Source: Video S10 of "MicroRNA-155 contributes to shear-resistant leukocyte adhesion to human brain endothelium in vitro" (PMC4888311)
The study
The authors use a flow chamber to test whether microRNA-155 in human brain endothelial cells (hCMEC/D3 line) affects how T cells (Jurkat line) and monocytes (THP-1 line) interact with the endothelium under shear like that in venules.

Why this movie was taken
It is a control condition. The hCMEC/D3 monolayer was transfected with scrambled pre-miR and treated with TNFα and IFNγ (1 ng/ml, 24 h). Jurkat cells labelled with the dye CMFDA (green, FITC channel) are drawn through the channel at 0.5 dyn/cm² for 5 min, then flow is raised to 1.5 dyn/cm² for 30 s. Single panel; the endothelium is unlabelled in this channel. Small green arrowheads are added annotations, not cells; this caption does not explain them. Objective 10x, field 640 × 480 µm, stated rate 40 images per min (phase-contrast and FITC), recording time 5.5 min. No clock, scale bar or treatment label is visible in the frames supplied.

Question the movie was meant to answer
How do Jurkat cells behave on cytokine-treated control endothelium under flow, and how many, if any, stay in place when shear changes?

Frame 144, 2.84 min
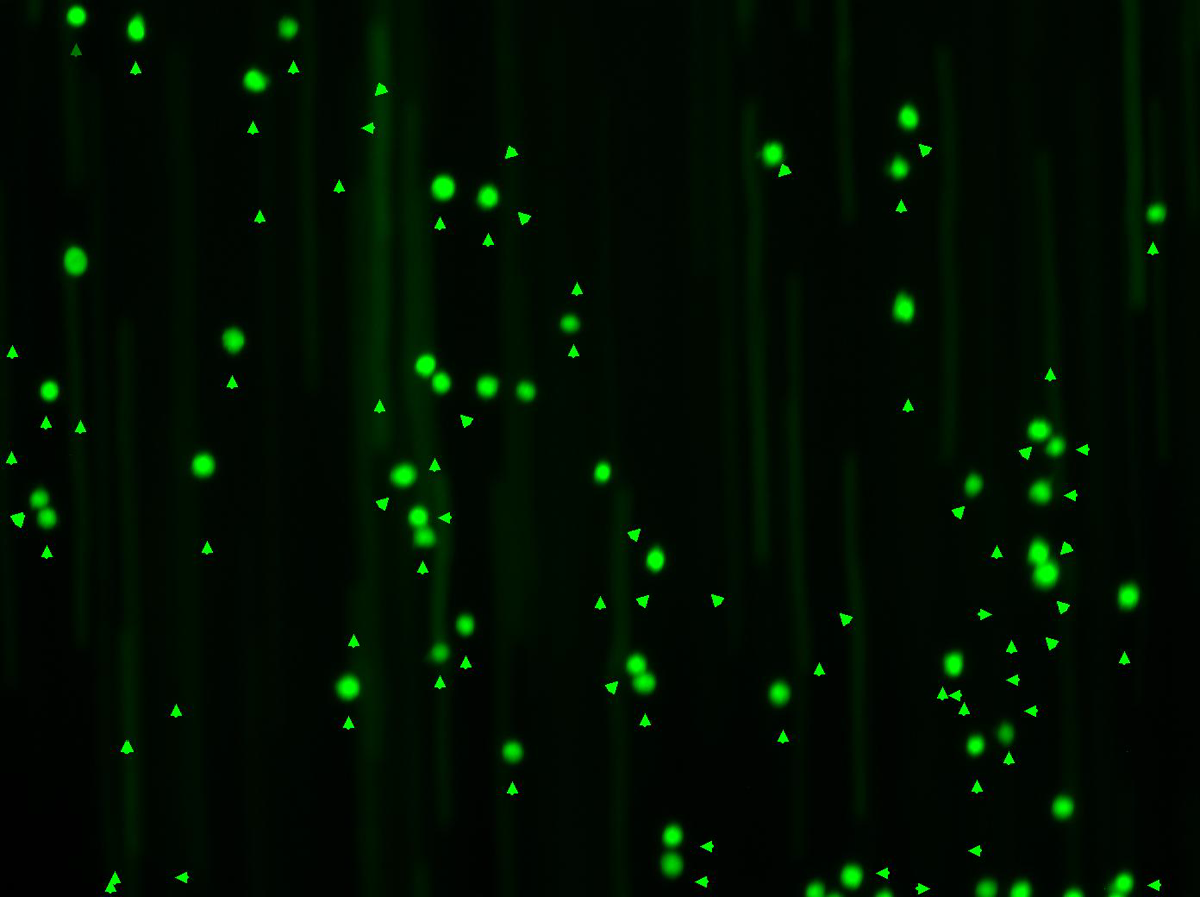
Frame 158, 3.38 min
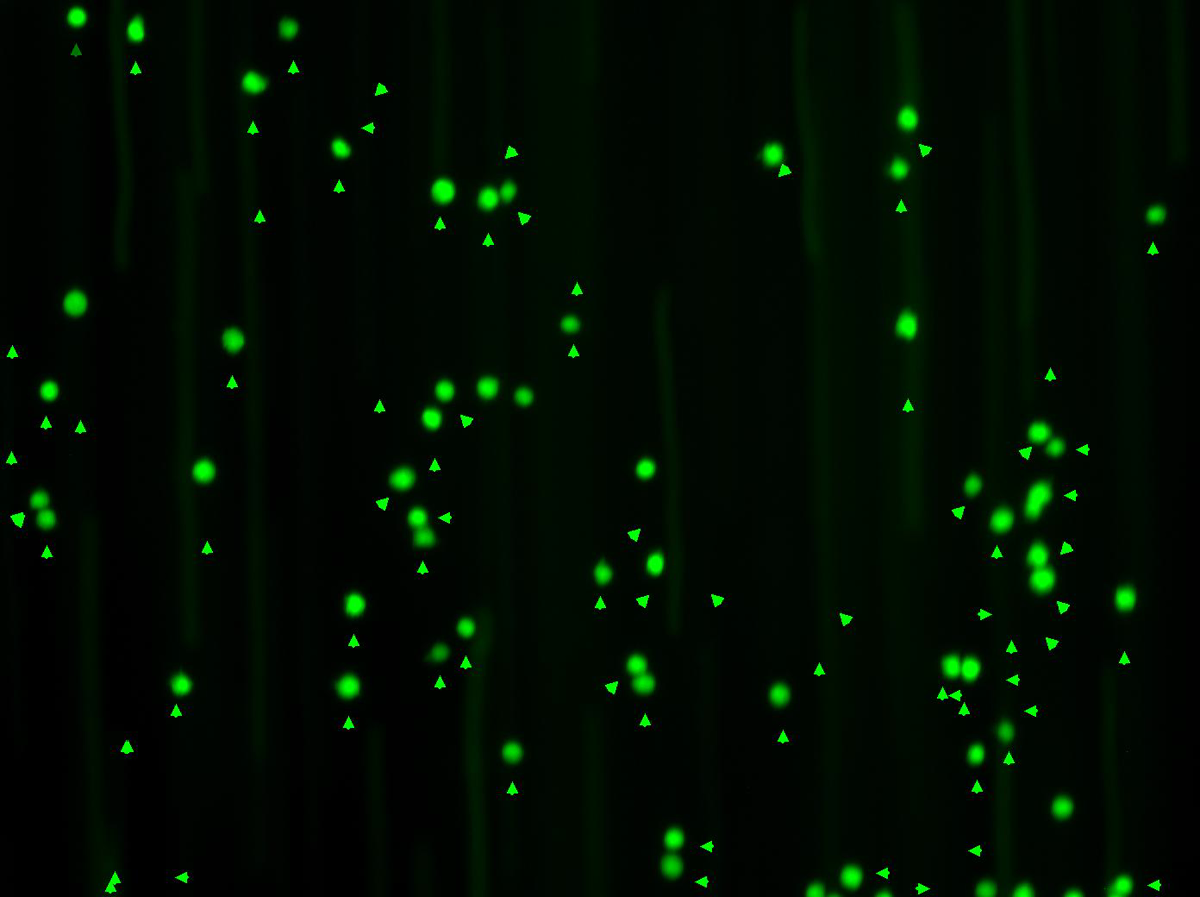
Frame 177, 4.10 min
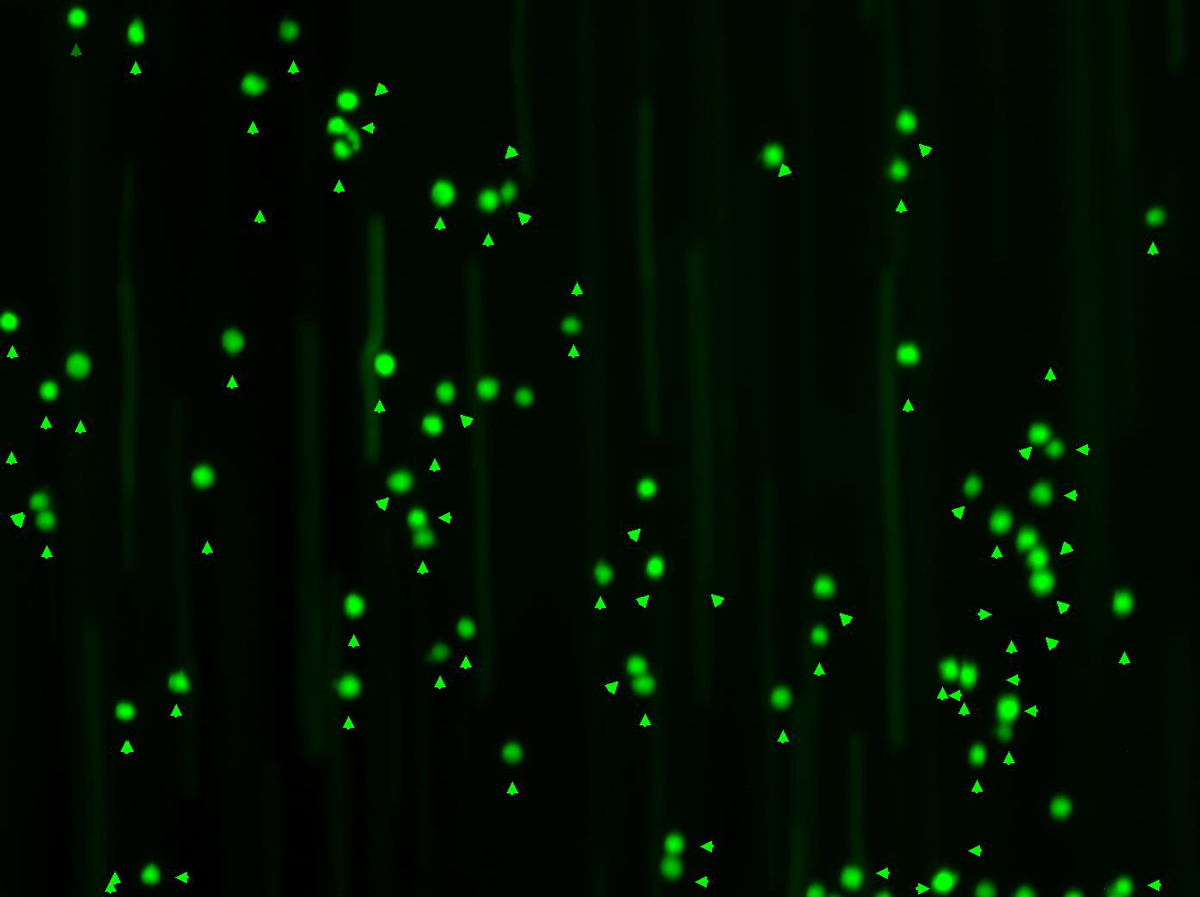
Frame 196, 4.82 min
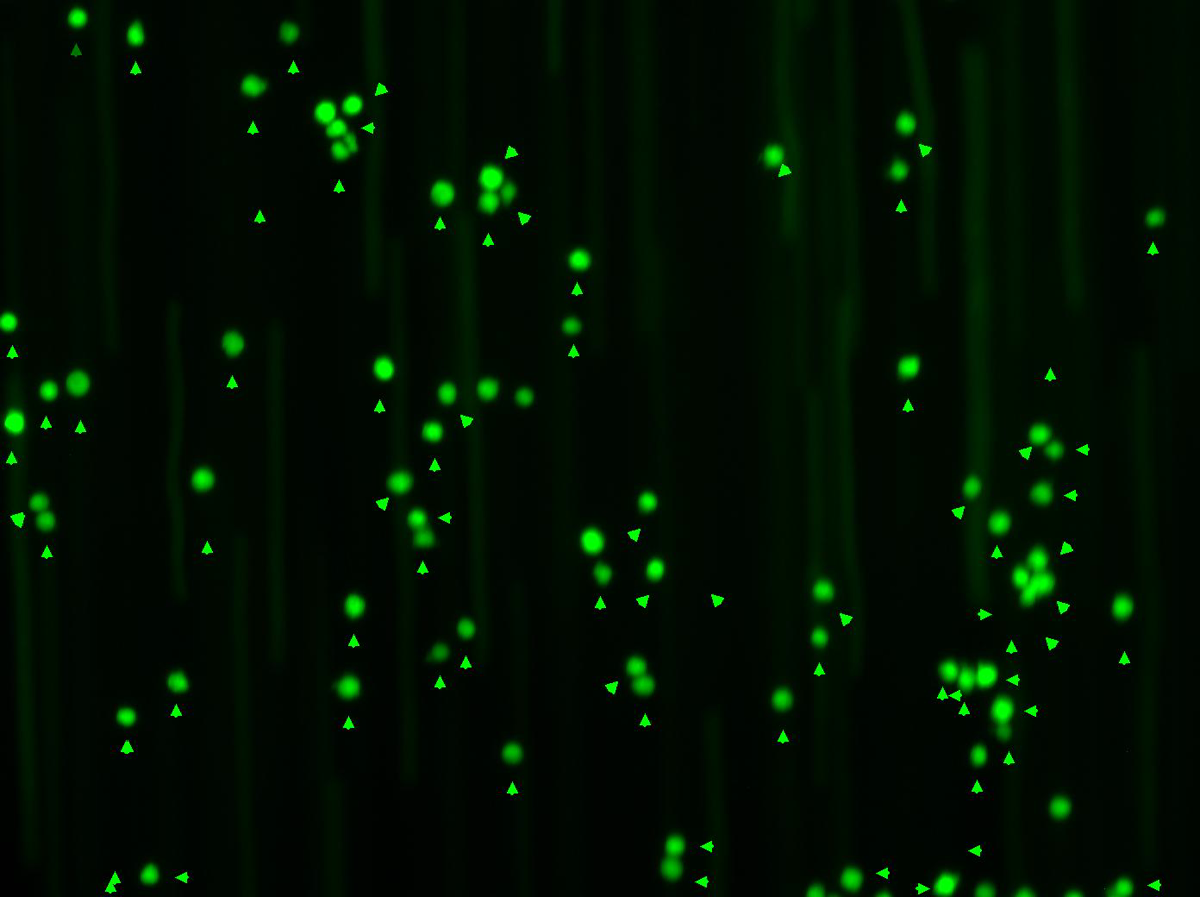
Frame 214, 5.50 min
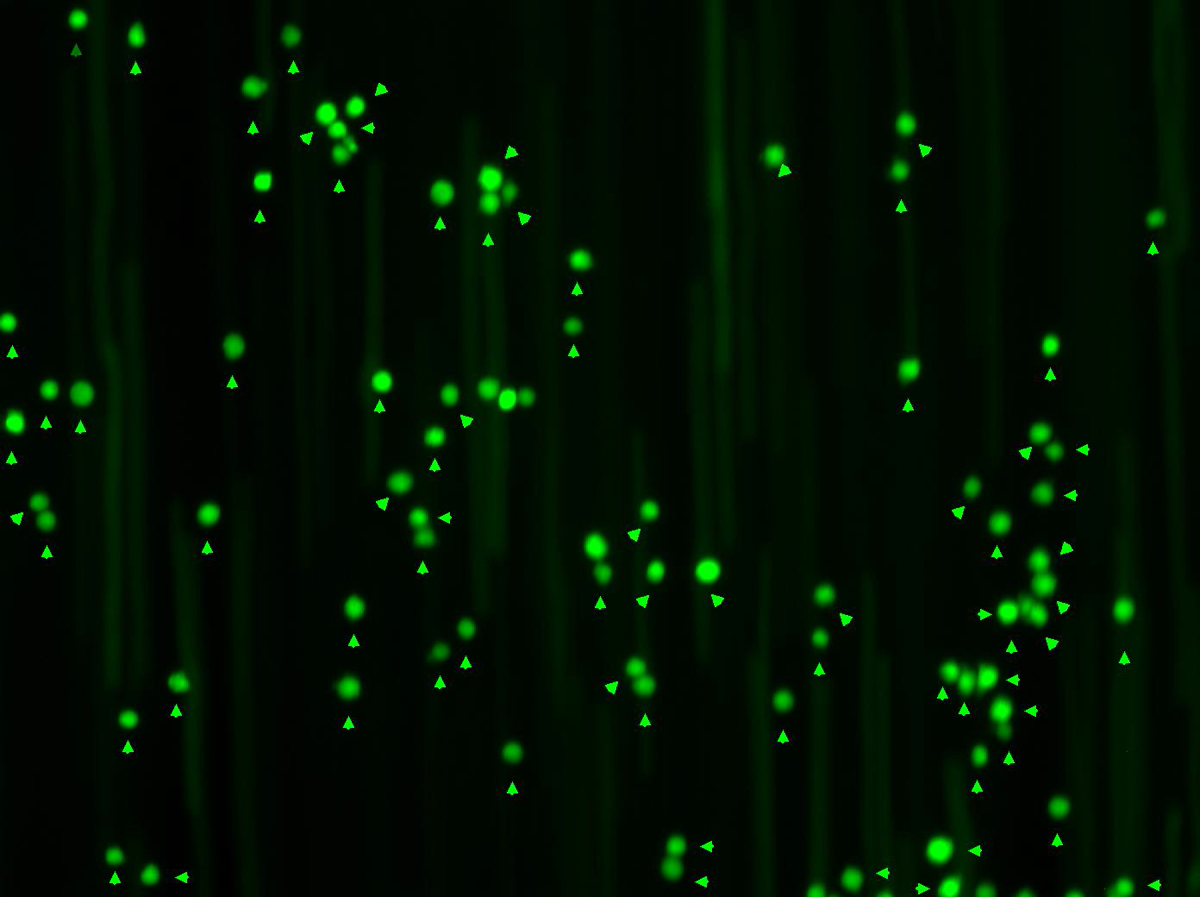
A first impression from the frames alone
One held T cell becomes the seed of a rosette in less than a minute. Seen: a single cell sits there from about 3.30 to 3.76 min. A two-lobed arrival brakes just upstream at 3.91 and bends around it by 4.06. More cells then join, giving a tight group of about five by 4.40 to 4.55 min, while much surrounding endothelium stays bare. One touching cell later leaves. Inference: the first cells may slow or tether followers (leukocyte-leukocyte capture through L-selectin and PSGL-1 is known in other systems), so capture becomes locally self-reinforcing. A patch of adhesion-rich endothelium or arrival of pre-formed clumps would look alike.

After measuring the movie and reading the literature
T cells under flow stop beside held cells
A held T cell was joined by a ready-made pair and two more cells within about 40 seconds, and in this movie 10 of 74 tracked cells stopped touching a held one against about 4 expected by chance, but it is not shown that the first cell caused the pile-up.

First, what is not shown. The claim that the first cell seeds the cluster needs a higher capture rate per passing cell after it lands, and blocking or staining. The first could not be measured fairly at one site picked for being striking, with three retained arrivals; the others are not in the movie. The timing test that could be run did not support it: landings close in space were not significantly close in time (p=0.08 to 0.91), and the crowding at the densest site reached p=0.056 with times shuffled.

What is seen is a real cluster. A single Jurkat cell stops at frame 155. At frame 172 a two-lobed object, twice its area and probably a joined pair, has slowed 9 µm short of it; by 174 one lobe has swung against the held cell. Cells stop at 175 and 181, and a large object pauses and leaves by 190. Five bodies stay to the end. The first recruit thus meets one of the reader's refutation conditions, arriving already joined. Streaks passing the site did not become more frequent.

Across the field, after removing six false detections by eye, 10 of 74 landings touched a held cell, against 3.6 expected from uniform placement and 5.8 from the strictest local placement (p=0.048). There was no excess at 45-75 px. THP-1 cells in S11 gave 13 of 88, against 5.0 and 6.0. The other movies are weaker: S1 drops to about three events after hand check, MOESM15 is not significant and MOESM14 shows nothing. So the excess is counted in two fields, one per cell type, and I claim no more.

Cell-cell contact capture and joined arrivals probably both contribute. One S1 cell hangs from a held cell by a thin stalk, and pairs or trios appear together in S1 and MOESM15. Sticky patches smaller than about 16 µm are not excluded. In S10 contacts lie mostly upstream or beside the held cell, but upstream also leads at non-contact distances and the other Jurkat movies do not share it, so I treat it as a lead only.

The paper counts cells per field (Figs 1 and 2) and does not discuss arrangement in the text read. Capture by held cells is known; PMC3281875 describes it downstream of neutrophils. This is an ordinary case of a known kind. Diluting the suspension, filtering clumps and mapping VCAM-1 would settle it.

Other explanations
1. Sticky endothelial patch (about 25%). For: clustering without significant timing link; cells slow before touching; paper shows VCAM1 knock-down cuts Jurkat adhesion strongly (Fig. 2a), so uneven VCAM1 could place cells, though its distribution is not shown. Against: local-jitter null exceeded at 30-120 px in S10 and S11. Patches smaller than about 16 µm not excluded. S1 phase contrast seen, not quantified.

2. Joined clumps only (about 10% as sole cause). For: the joined arrivals above. Against: most contact landings in S10 are single cells.

3. L-selectin/PSGL-1 secondary capture as named (about 5%). No molecular test. Contacts in S10 are upstream or beside; classic secondary capture is downstream (established knowledge). The S1 stalked cell is downstream, which is for it.

4. Re-detections: real. Six of 28 close landings in S10, three in S11 and two of six contacts in S1 were false; those in S10 and S11 were removed before the final counts. The hand check was not blinded.

5. Chance at a striking site: p=0.056.

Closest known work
PMC3281875 (opened, passages): moving tumour cells tend to be captured by an adherent neutrophil on its downstream side, not upstream or lateral. Same: a held cell helps stop a flowing one. Left as new: only like-with-like cells on brain endothelium, and an upstream/side tendency that is weak.

PMC5372244 (opened for one keyword, no match): sister study with the same assay.

PMC6143661 (abstract only): LFA-1/ICAM-1 T-cell aggregates in tumours, no flow.

L-selectin/PSGL-1 secondary capture and hydrodynamic recruitment are established knowledge; their primary papers were not found.

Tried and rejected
Raw automatic pair counts and elapsed-time ratios: inflated by re-detections. In the raw data the close-landing ratio was 3.6, 1.6, 2.4 and 0 by age of the held cell (0-15, 15-40, 40-80, 80-200 frames), with no steady trend. First MOESM14 and MOESM15 tracking failed, redone. Knox and scan with times shuffled: not significant. Streak flux: too few events. S1 as a replicate: weakened by the hand check. Brightness as a cell counter: saturated. My first claim that S1 was a significant repeat, and the emphasis on upstream bias, are withdrawn.

